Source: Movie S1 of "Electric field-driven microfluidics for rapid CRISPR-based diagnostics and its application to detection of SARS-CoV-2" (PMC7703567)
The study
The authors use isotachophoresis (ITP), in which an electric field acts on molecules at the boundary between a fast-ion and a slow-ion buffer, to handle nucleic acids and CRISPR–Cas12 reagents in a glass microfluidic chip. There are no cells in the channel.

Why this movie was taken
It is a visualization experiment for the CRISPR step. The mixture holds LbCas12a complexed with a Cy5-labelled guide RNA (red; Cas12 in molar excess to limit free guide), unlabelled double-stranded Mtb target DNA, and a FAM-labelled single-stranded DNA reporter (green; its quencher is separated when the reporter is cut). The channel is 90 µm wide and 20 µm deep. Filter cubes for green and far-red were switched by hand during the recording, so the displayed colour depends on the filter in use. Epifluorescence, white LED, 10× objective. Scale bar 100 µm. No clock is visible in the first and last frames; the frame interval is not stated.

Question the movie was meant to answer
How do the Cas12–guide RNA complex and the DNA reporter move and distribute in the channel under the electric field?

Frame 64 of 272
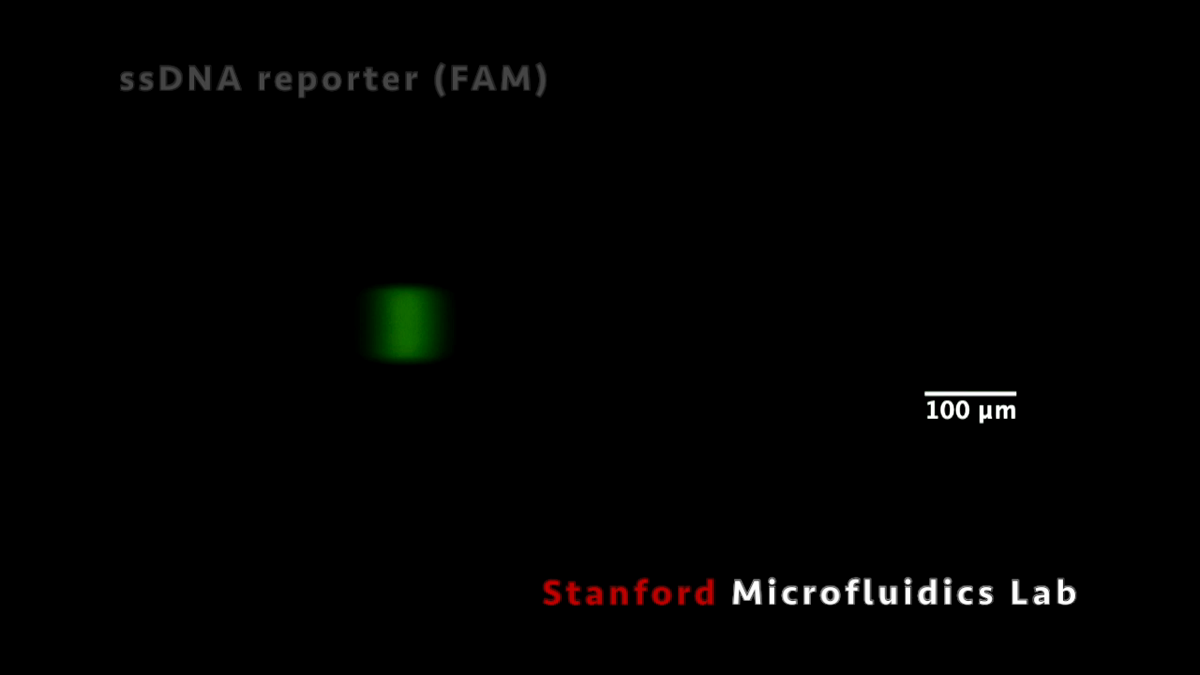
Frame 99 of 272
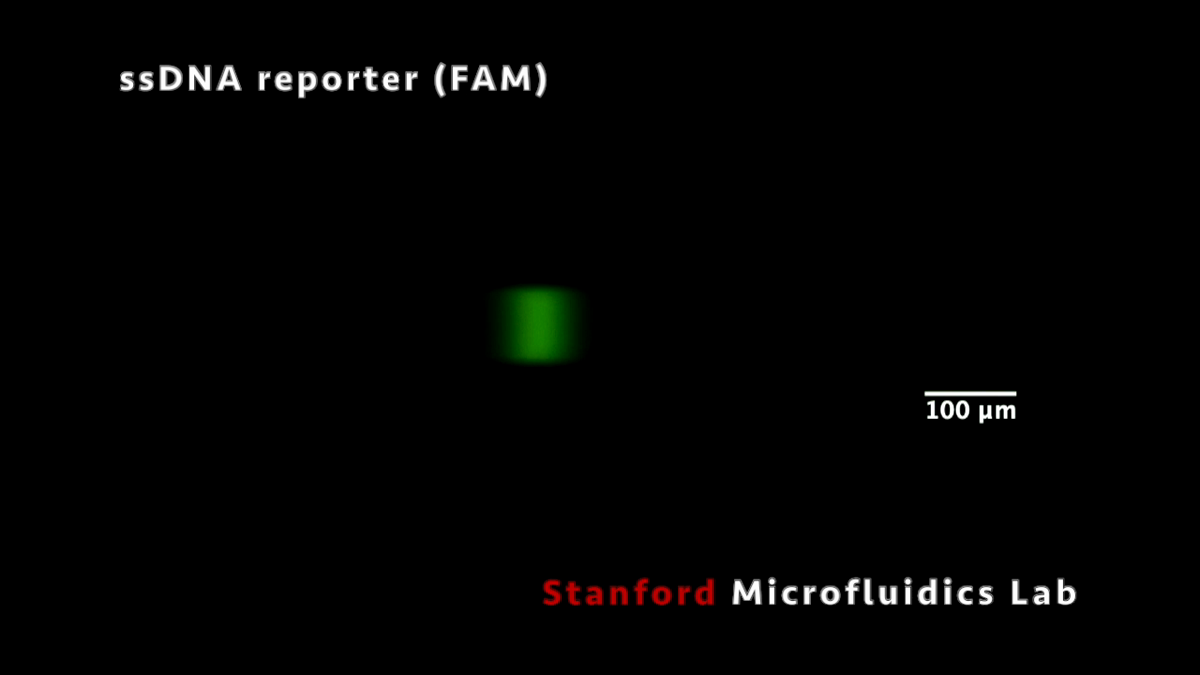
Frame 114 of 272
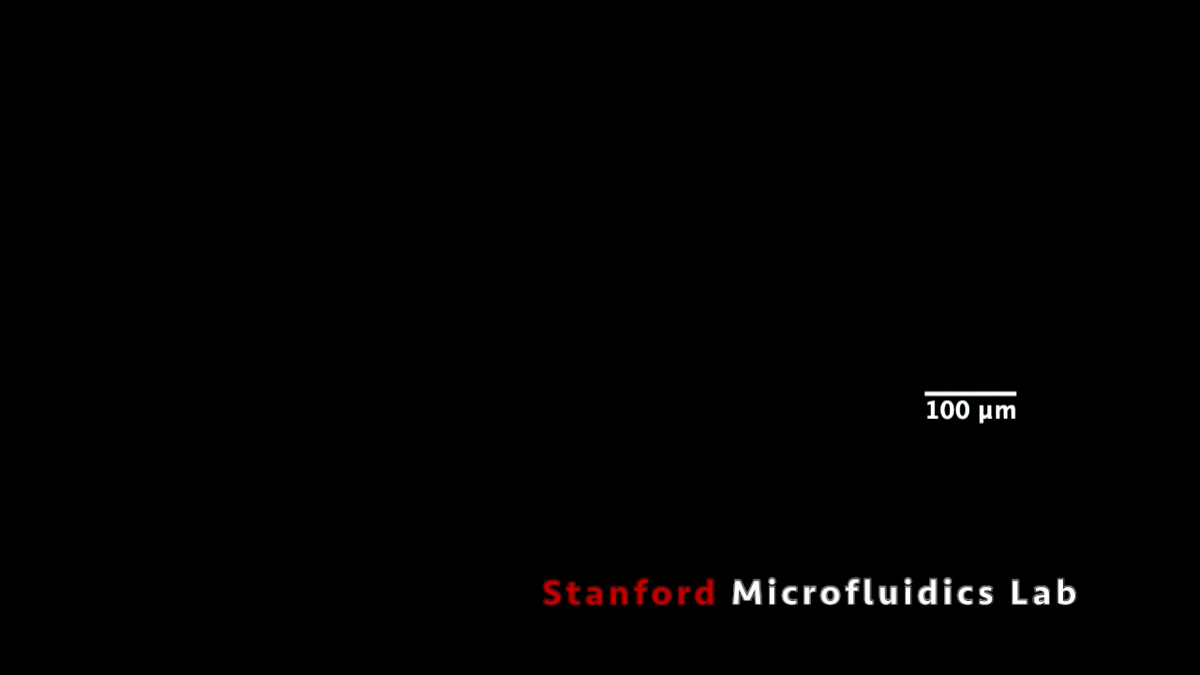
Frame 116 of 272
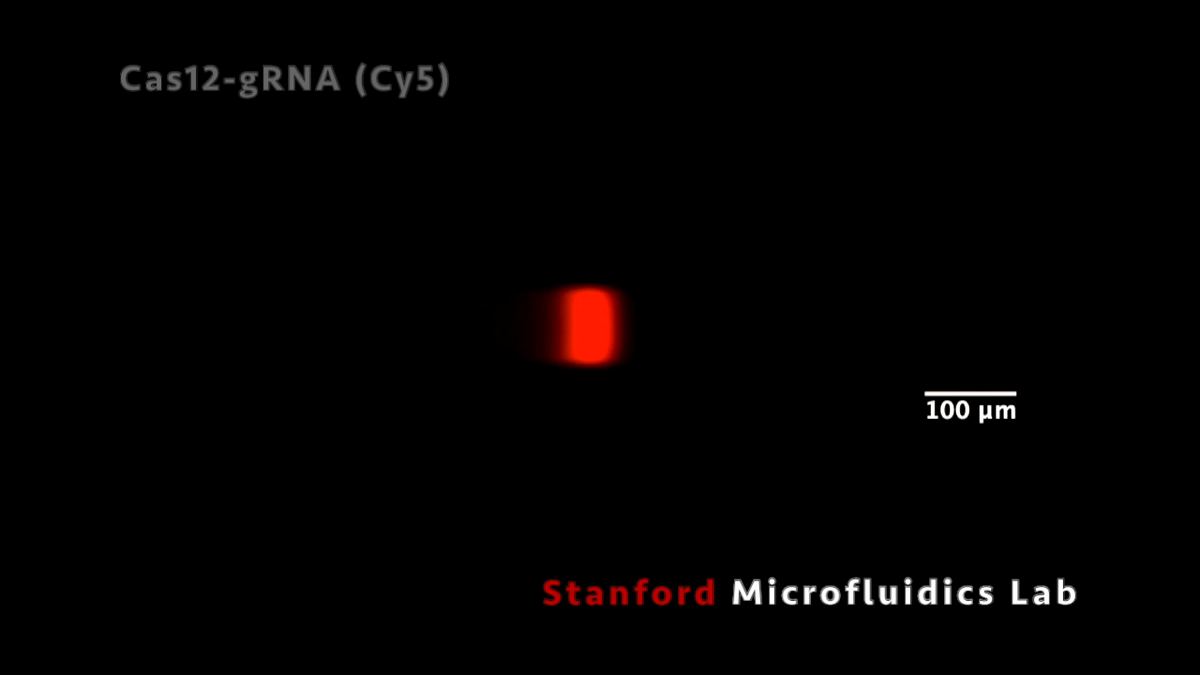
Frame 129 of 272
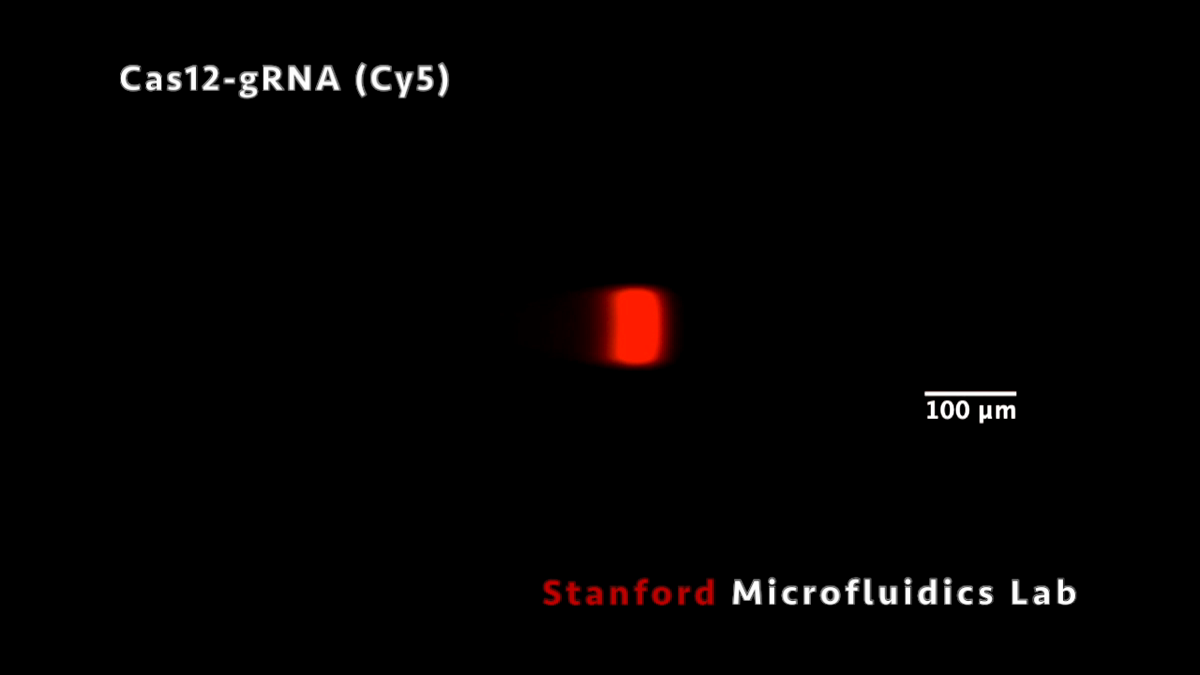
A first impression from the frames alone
Reporter peak probably rides ahead of the Cas12a–guide peak, with the same sign across the field and no sideways shift. Seen: Cy5-to-FAM changes jump forward beyond steady transport by roughly 25–35 µm, while FAM-to-Cy5 changes fall short by roughly 15 µm. A fixed lead of reporter over guide plus some lost recording time explains both. Two further checks favour a real offset. The changes occur before, near and beyond mid-field, so a wavelength-dependent magnification error should reverse sign, and the sign stays the same. The zones also share the same cross-channel position to about one contact-sheet pixel (2.5 µm), so any filter-cube shift would have to lie almost purely along the channel. Inference: the guide complex has the lower mobility and sits nearer the trailing ion, where its soft tail also lies. Co-focusing would then be partial, with enzyme and substrate peaks displaced by a sizeable fraction of a zone length.

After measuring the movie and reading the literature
Reporter DNA glow leads the Cas12–guide band
In a gene-test chip where an electric field gathers molecules into one moving band, the glowing reporter sits about 20 micrometres ahead of the Cas12–guide complex, and the authors already measured, plotted and reported this.

The chip gathers Cas12a-guide complex and DNA reporter into one moving band between a fast and a slow buffer ion. The first reader suspected that the reporter rides ahead of the complex. It does, and the paper says so.

First, what could not be tested: no bead registration, simultaneous two-colour image or reversed run is available, and the other two movies show one colour only. The cause of the offset is therefore inferred. The count is 4 of 4 filter changes in one run.

I tracked the band in every camera image. It moves at a steady 4.1-4.2 µm per movie frame. At the changes it steps by +36, -15, +28 and -17 µm beyond steady transport: forward on switching to reporter, backward on switching to guide. Thirty-five sham changes inside single-colour segments gave at most 1.2 µm. Three measures of position agree, so clipping of the red display is not the cause. The lead is about 15-26 µm, depending on how much travel is lost during the changes.

Some measurements count against a simple constant lead. The forward steps differ by 8 µm, and letting the lead shrink along the field improves the fit (2.24 to 1.39 µm). Unequal lost time or slight magnification difference would do this. Magnification alone fits worse and cannot explain the near-centre step. Lost time alone would need to be negative twice. A sideways step of up to 1.1 µm alternates with the filter, so the cubes are probably not perfectly aligned; a larger shift exactly along the channel is unlikely but not excluded.

The source reports the finding outright. The legend of SI Fig. S3 gives widths of about 58 and 40 µm and places reporter 'slightly ahead (~ 20 μm)' of Cas12-gRNA. The Fig. 1C inset draws both profiles with this offset. My range brackets their number. SI Figs. S1, S2 and S4 do not explain it.

The likely cause is ordinary isotachophoresis: the species with higher mobility sits nearer the leading ion. The paper brackets the complex's mobility but does not measure it.

One correction to the reader: Methods call the green signal cleaved reporter, and intact reporter is quenched. The green band mainly shows product, so displacement of enzyme from substrate goes beyond the movie. With widths of 40-58 µm and a 20 µm shift, overlap is also still large, as the authors say.

Verdict: correct observation, plausible but untested mechanism, already measured and plotted in the source (the nearest paper opened). Nothing in the observation is new. Interest is low.

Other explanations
(a) Filter-cube image shift along the channel, about 20%. For: manual switching, no bead control found in the text read, alternating sideways step. Against: sideways step at most 1.1 µm against 15-36 µm, so the wedge would have to lie almost along the channel; it cannot by itself give the width difference or the Cy5-only tail. (b) Wavelength-dependent magnification alone, about 2%: without a lead, fits are worse (rms 4.2 and 10.4 µm against 2.2), and the near-centre change still jumps -15.4 µm. As an addition to a lead it is not excluded: it improves the equal-loss fit (1.39 µm). (c) Lost recording time alone, under 1%: it fits best of all (rms 1.18 µm) but only with free losses, two of them negative (-17.9, -16.4 µm), which missing time cannot give. Some lost time probably explains why forward jumps are larger. (d) Display clipping of Cy5, about 2%: three position measures agree, and the last, less clipped segment gives the same step.

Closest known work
PMC7703567 (source, opened): same recording, same sign, same size. Nothing in the observation is left as new; what remains is only the untested cause. PMC5585209 (opened, passages only): peak-mode ITP and hybridisation at the interface; no two-colour offset in passages read. PMC10392624 (opened, passages only): CRISPR-kinetics commentary citing the source; no peak offset in passages read.

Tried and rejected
First tracking pass misread saturated red as green; replaced by checks. Lost time alone, magnification alone and clipping were tested and rejected. Movies S2 and S3 cannot serve as replicates. Five searches surfaced no closer open paper; this does not show that none exists.

